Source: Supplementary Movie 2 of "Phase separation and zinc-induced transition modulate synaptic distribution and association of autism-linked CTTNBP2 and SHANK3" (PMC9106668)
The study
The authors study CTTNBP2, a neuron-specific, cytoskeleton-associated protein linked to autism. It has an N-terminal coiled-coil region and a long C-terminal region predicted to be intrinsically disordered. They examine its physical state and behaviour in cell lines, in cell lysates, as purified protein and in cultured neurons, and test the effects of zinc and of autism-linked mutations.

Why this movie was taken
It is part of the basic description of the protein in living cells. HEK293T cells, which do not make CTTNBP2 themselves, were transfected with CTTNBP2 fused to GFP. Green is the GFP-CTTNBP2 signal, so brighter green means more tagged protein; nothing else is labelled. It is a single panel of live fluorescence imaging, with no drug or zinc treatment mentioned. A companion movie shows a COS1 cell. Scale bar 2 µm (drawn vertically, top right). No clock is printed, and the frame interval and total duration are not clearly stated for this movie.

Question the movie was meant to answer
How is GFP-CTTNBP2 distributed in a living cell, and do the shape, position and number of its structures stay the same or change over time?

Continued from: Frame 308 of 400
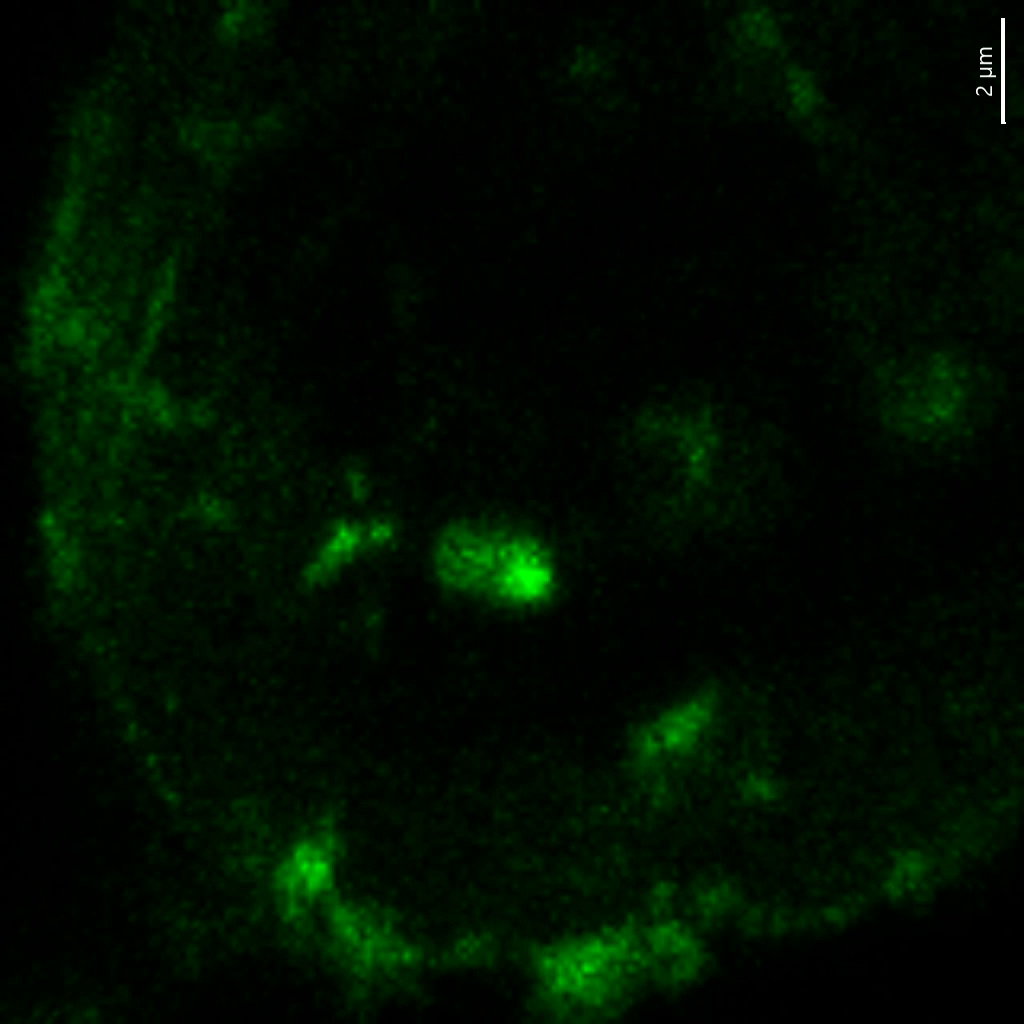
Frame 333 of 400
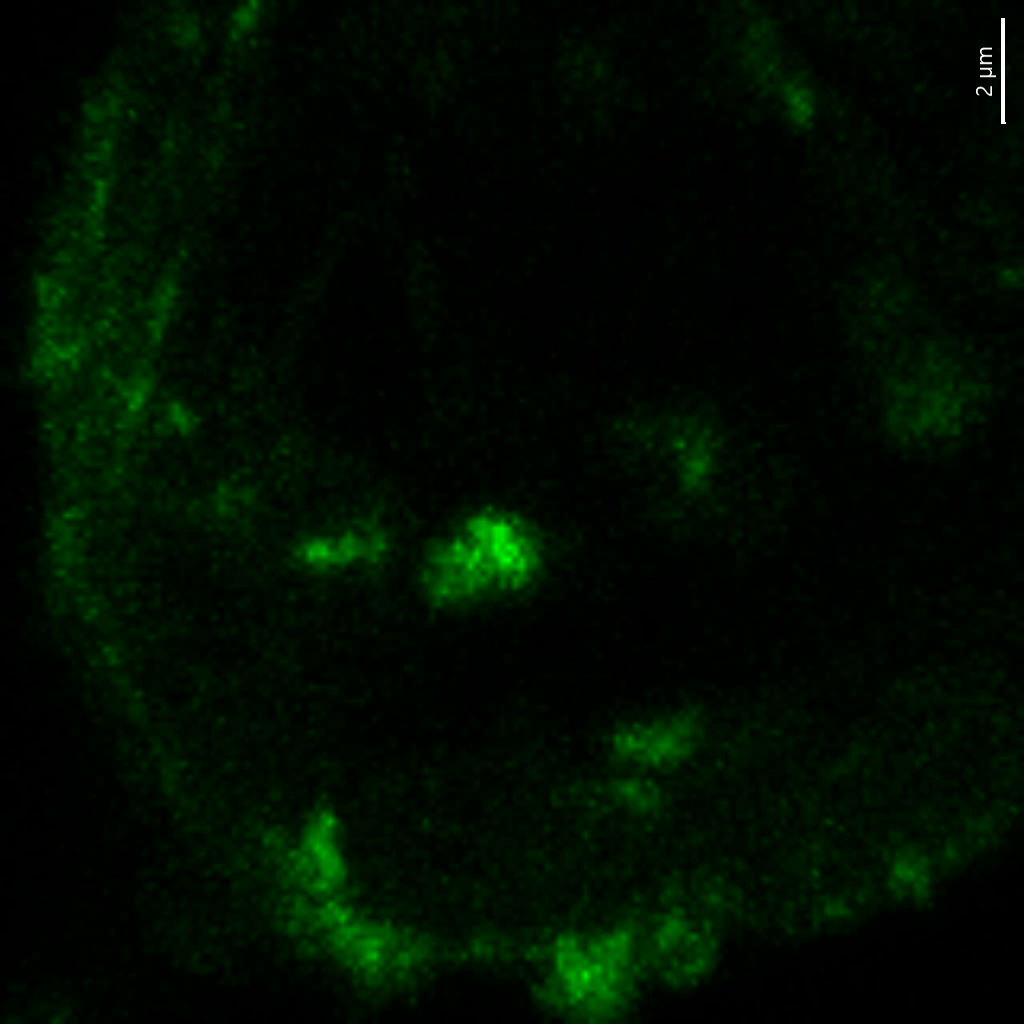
CTTNBP2's main assembly behaves as two lobes joined by a flexible link. The dimmer lobe pulls slightly away from the denser one, leaving a clear notch and a length of about 2.7 µm, then swings around it from the side facing the dark interior to the side facing the cortex. The notch partly fills by the end, so the lobes stay cohesive without blending. Such a hinge-like swing is probably driven by tugging from unlabelled cytoskeleton, although out-of-plane rotation may contribute.

The remnant-derived streak bends into a hook and then straightens into a short bar. Its tip comes within about 0.5 µm of the assembly without clear contact, suggesting a flexible strand along a moving filament or membrane. The wedge nearer the cortex dims as a small body appears beneath it, through budding or a focus change.

At the cortex, the compact clump draws into an upright, inward-pointing form. Part of its neighbour looks ring-like through much of this stretch, perhaps because CTTNBP2 surrounds a vesicle or membrane fold; both remain anchored.

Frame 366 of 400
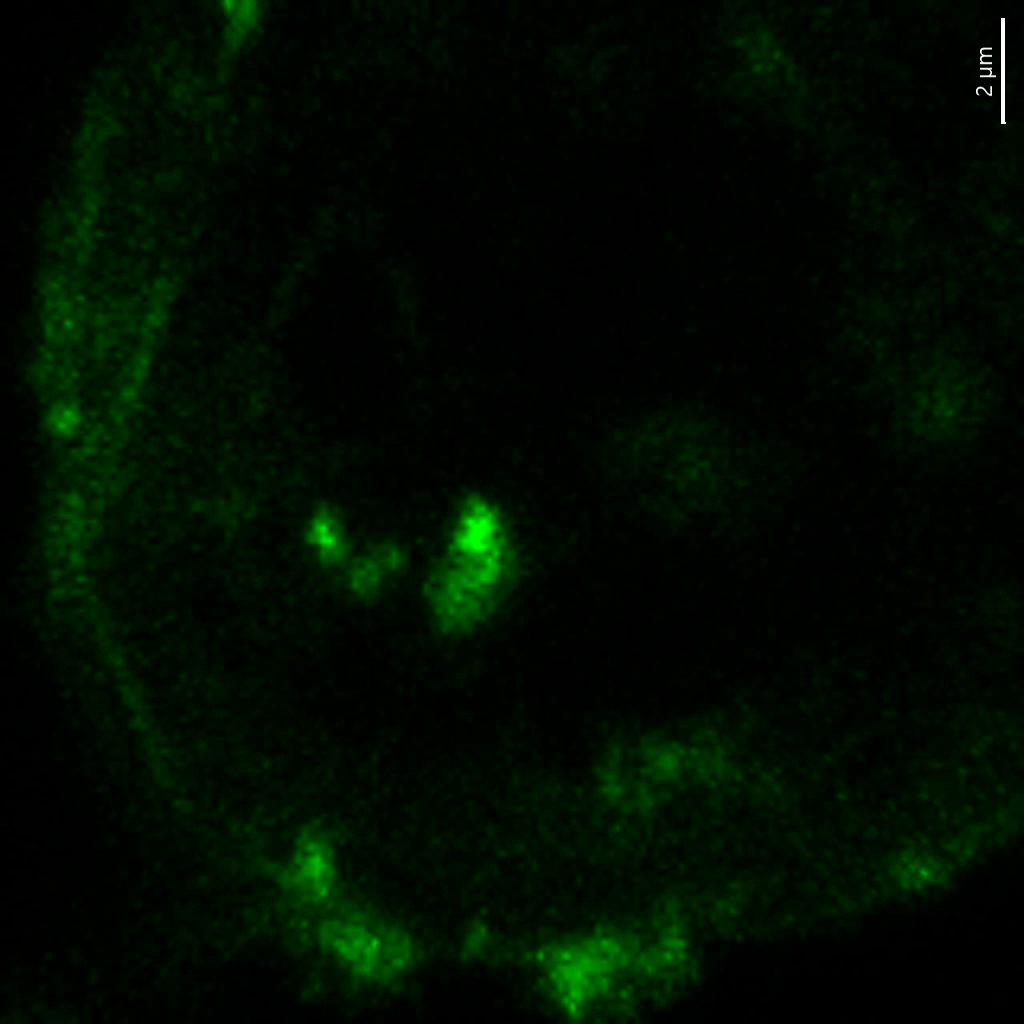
CTTNBP2's main assembly first blends its two lobes and is then drawn out again, so its compaction is once more reversible. The notch fills early, leaving a broad, nearly round body. It then narrows to about 1.5 µm and lengthens to about 2.7 µm, with a bright core at the end facing the dark interior and a dimmer end toward the cortex. Cohesive material under unlabelled cytoskeletal pull fits this, though rotation through focus could contribute.

The remnant-derived bar bends into a hook, thins, and nearly parts into a bright punctum and a dimmer, bent piece. Earlier links reformed, so this may not be lasting fission.

Nearer the cortex, the wedge and the small body beneath it spread into a partly open loop, then blur and dim. They were probably parts of one bent structure, or lie along one membrane, making the budding I suggested less likely. The cortical clump's upright part shortens but remains anchored, while its neighbour's ring-like part opens into an arm.

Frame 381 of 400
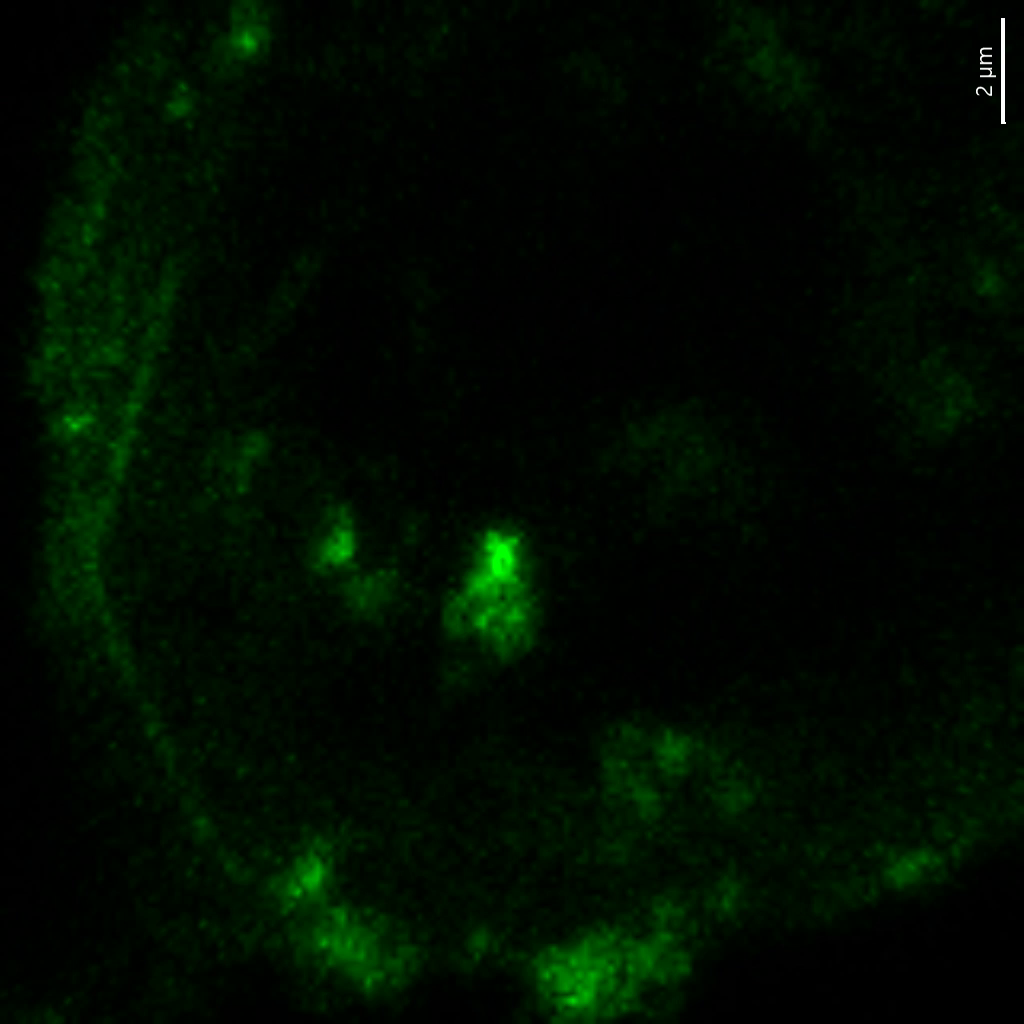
CTTNBP2's main assembly is rearranging within itself: its dense core and dimmer part stay joined but do not mix. The body first straightens, then a shoulder bulges from the side facing the remnant. By the end a compact core sits on a broad, mottled base about 1.7 µm wide. The core shifts about 0.7 µm toward the cortex while total length hardly changes, so material has probably spread sideways rather than being stretched further. Soft, uneven material under local pull fits this, though rotation could contribute.

The remnant's bright punctum barely moves as its bent partner fades to a diffuse patch, through dispersal or loss of focus. Nearer the cortex, the dim body opens into an arch in place, supporting one deformable, tethered structure.

Along the far edge, CTTNBP2 now traces two nearly straight stretches, one reaching inward and one running along the cell edge almost to the anchored cortical clump. They meet at a bend on the edge and together exceed 10 µm. They may be one bent microtubule, bundle or membrane fold, or two structures that meet; either fits better than a chain of droplets.

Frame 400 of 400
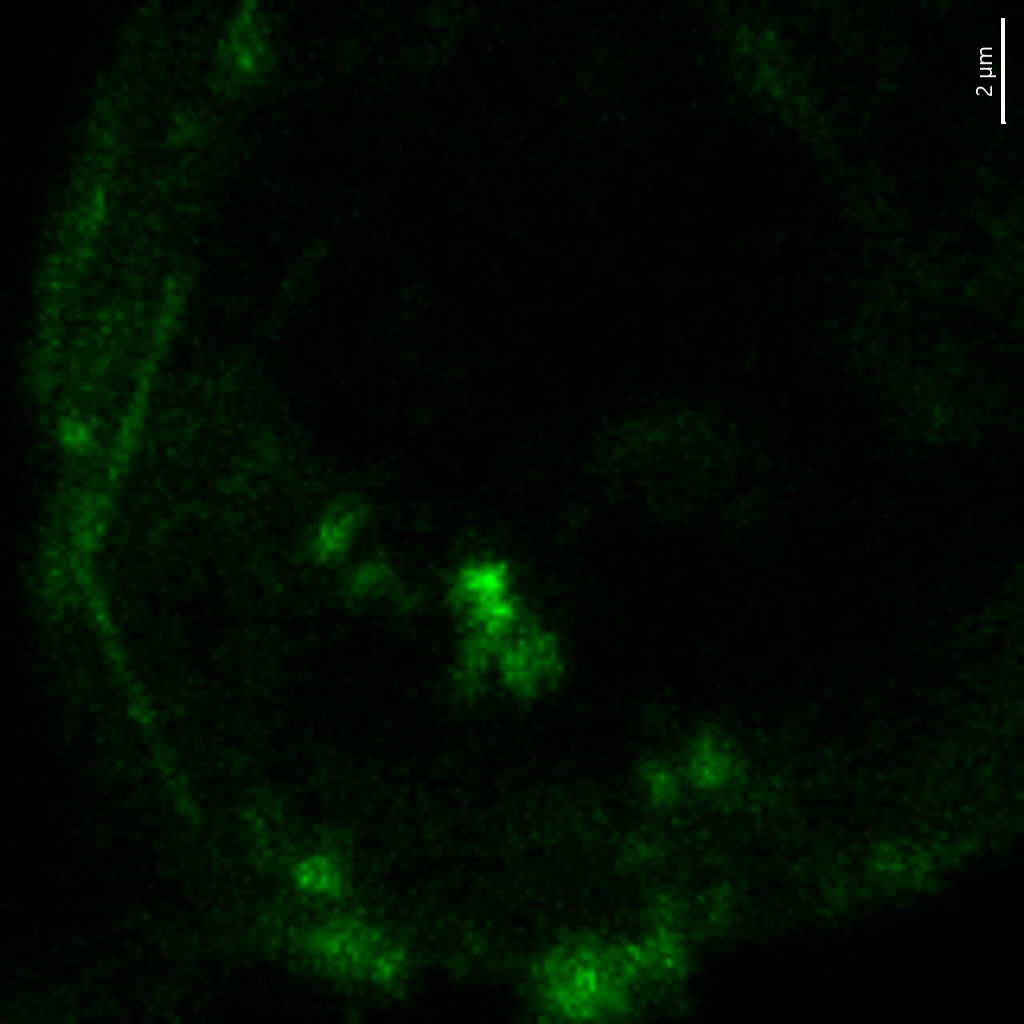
CTTNBP2's main assembly ends the movie still cohesive but unmixed. Its dense core and mottled base drift slowly toward the cortex, the core by about 0.6 µm. The body also lengthens slightly, from about 2.5 to 2.8 µm, and in the last few frames the core tips toward the remnant and a notch divides the base into two legs. Local pulling on soft, uneven material fits this, though rotation could contribute.

Nearer the cortex, the arch gathers into two compact puncta about 1 µm apart with only faint signal between them. This may be fission, or a link out of focus. The remnant's faint partner sharpens again, favouring loss of focus over dispersal. The cortical clump's upright part rounds up in place, and the two far-edge stretches that meet at a bend persist, supporting filament or membrane binding.

Overall, CTTNBP2 keeps anchored cortical clumps, although one stretch of the band lost about half its early signal, while its cytoplasmic bodies change shape, position and apparent number. They behave more like sticky, gel-like condensates tied to cytoskeleton than free liquid drops, although shape alone cannot show how fast protein exchanges.

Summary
CTTNBP2 is a neuronal scaffold. In other work its coiled-coil region supports self-association, its middle region binds microtubules and its C-terminal end binds cortactin (PMC7654188); its disordered region could add weak contacts. Here, overexpressed in HEK293T cells, it forms a patchy cortical pool, separate cytoplasmic bodies and a dim diffuse pool. No clock is shown and some frames repeat the one before, so times are frame numbers.

At frame 1 the main assembly is curled and partly open. It becomes a lobed chain by frame 74 and a dumbbell by about frame 134, then its neck opens and it lies in two parts at frame 168. The moving part draws out a tail, retracts it and looks nearly round around frame 286, probably partly by turning end-on. It is two-lobed again by frame 308 and ends as a dense core on a notched base at frame 400. One punctum runs almost 4 µm inward around frames 137 to 145, returns, and repeats a shorter trip by frame 237. Cortical clumps remodel but stay anchored. Soft, cohesive material pulled by cytoskeleton or membrane probably explains this, though neither is labelled.

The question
GFP-CTTNBP2 is concentrated along the cell edge and in irregular cytoplasmic bodies, with fainter lines and diffuse signal. The structures do not stay the same. Cytoplasmic bodies change shape (frames 1, 74, 308, 400) and position, and their visible number changes as links open and close (frame 168). Cortical clumps keep their places while changing form, but one stretch of the band loses about half its signal by frame 200. The companion COS1 movie shows similar irregular, shape-changing bodies. The movie answers clearly for distribution, shape and position, but only partly for number: bodies leave and enter focus, as the brief focus shift at frame 237 and a one-frame brightening at frame 308 show, so true fusion and fission stay uncertain. Shape alone cannot establish a liquid or gel state, and without a time scale I cannot give rates.

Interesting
First, CTTNBP2 traces smooth lines near the far edge (frames 74 and 308); by frames 381 to 400 two straight stretches meet at a bend and together exceed 10 µm. It may coat a microtubule, actin bundle or membrane fold. I am fairly confident of the lines, unsure of their identity or whether they are one structure. Co-label tubulin, actin and membrane, then add nocodazole or latrunculin.

Second, bodies stay joined without lasting mixing or rounding: a bright core persists beside dimmer material at frames 308 and 400. This could mean gel-like material, clustered separate bodies or cytoskeletal tension. Confidence is moderate, because tilt can mimic shape change. Photobleach half a body, image fast volumes, and repeat after depolymerising filaments.

Third, some bodies look hollow or ring-like, as in the former partner at frame 168 and a cortical clump through about frames 314 to 333. CTTNBP2 might surround a vesicle, or a bent strand might be seen in section. Confidence is low. Use membrane and endosome markers, super-resolution, or correlative electron microscopy.

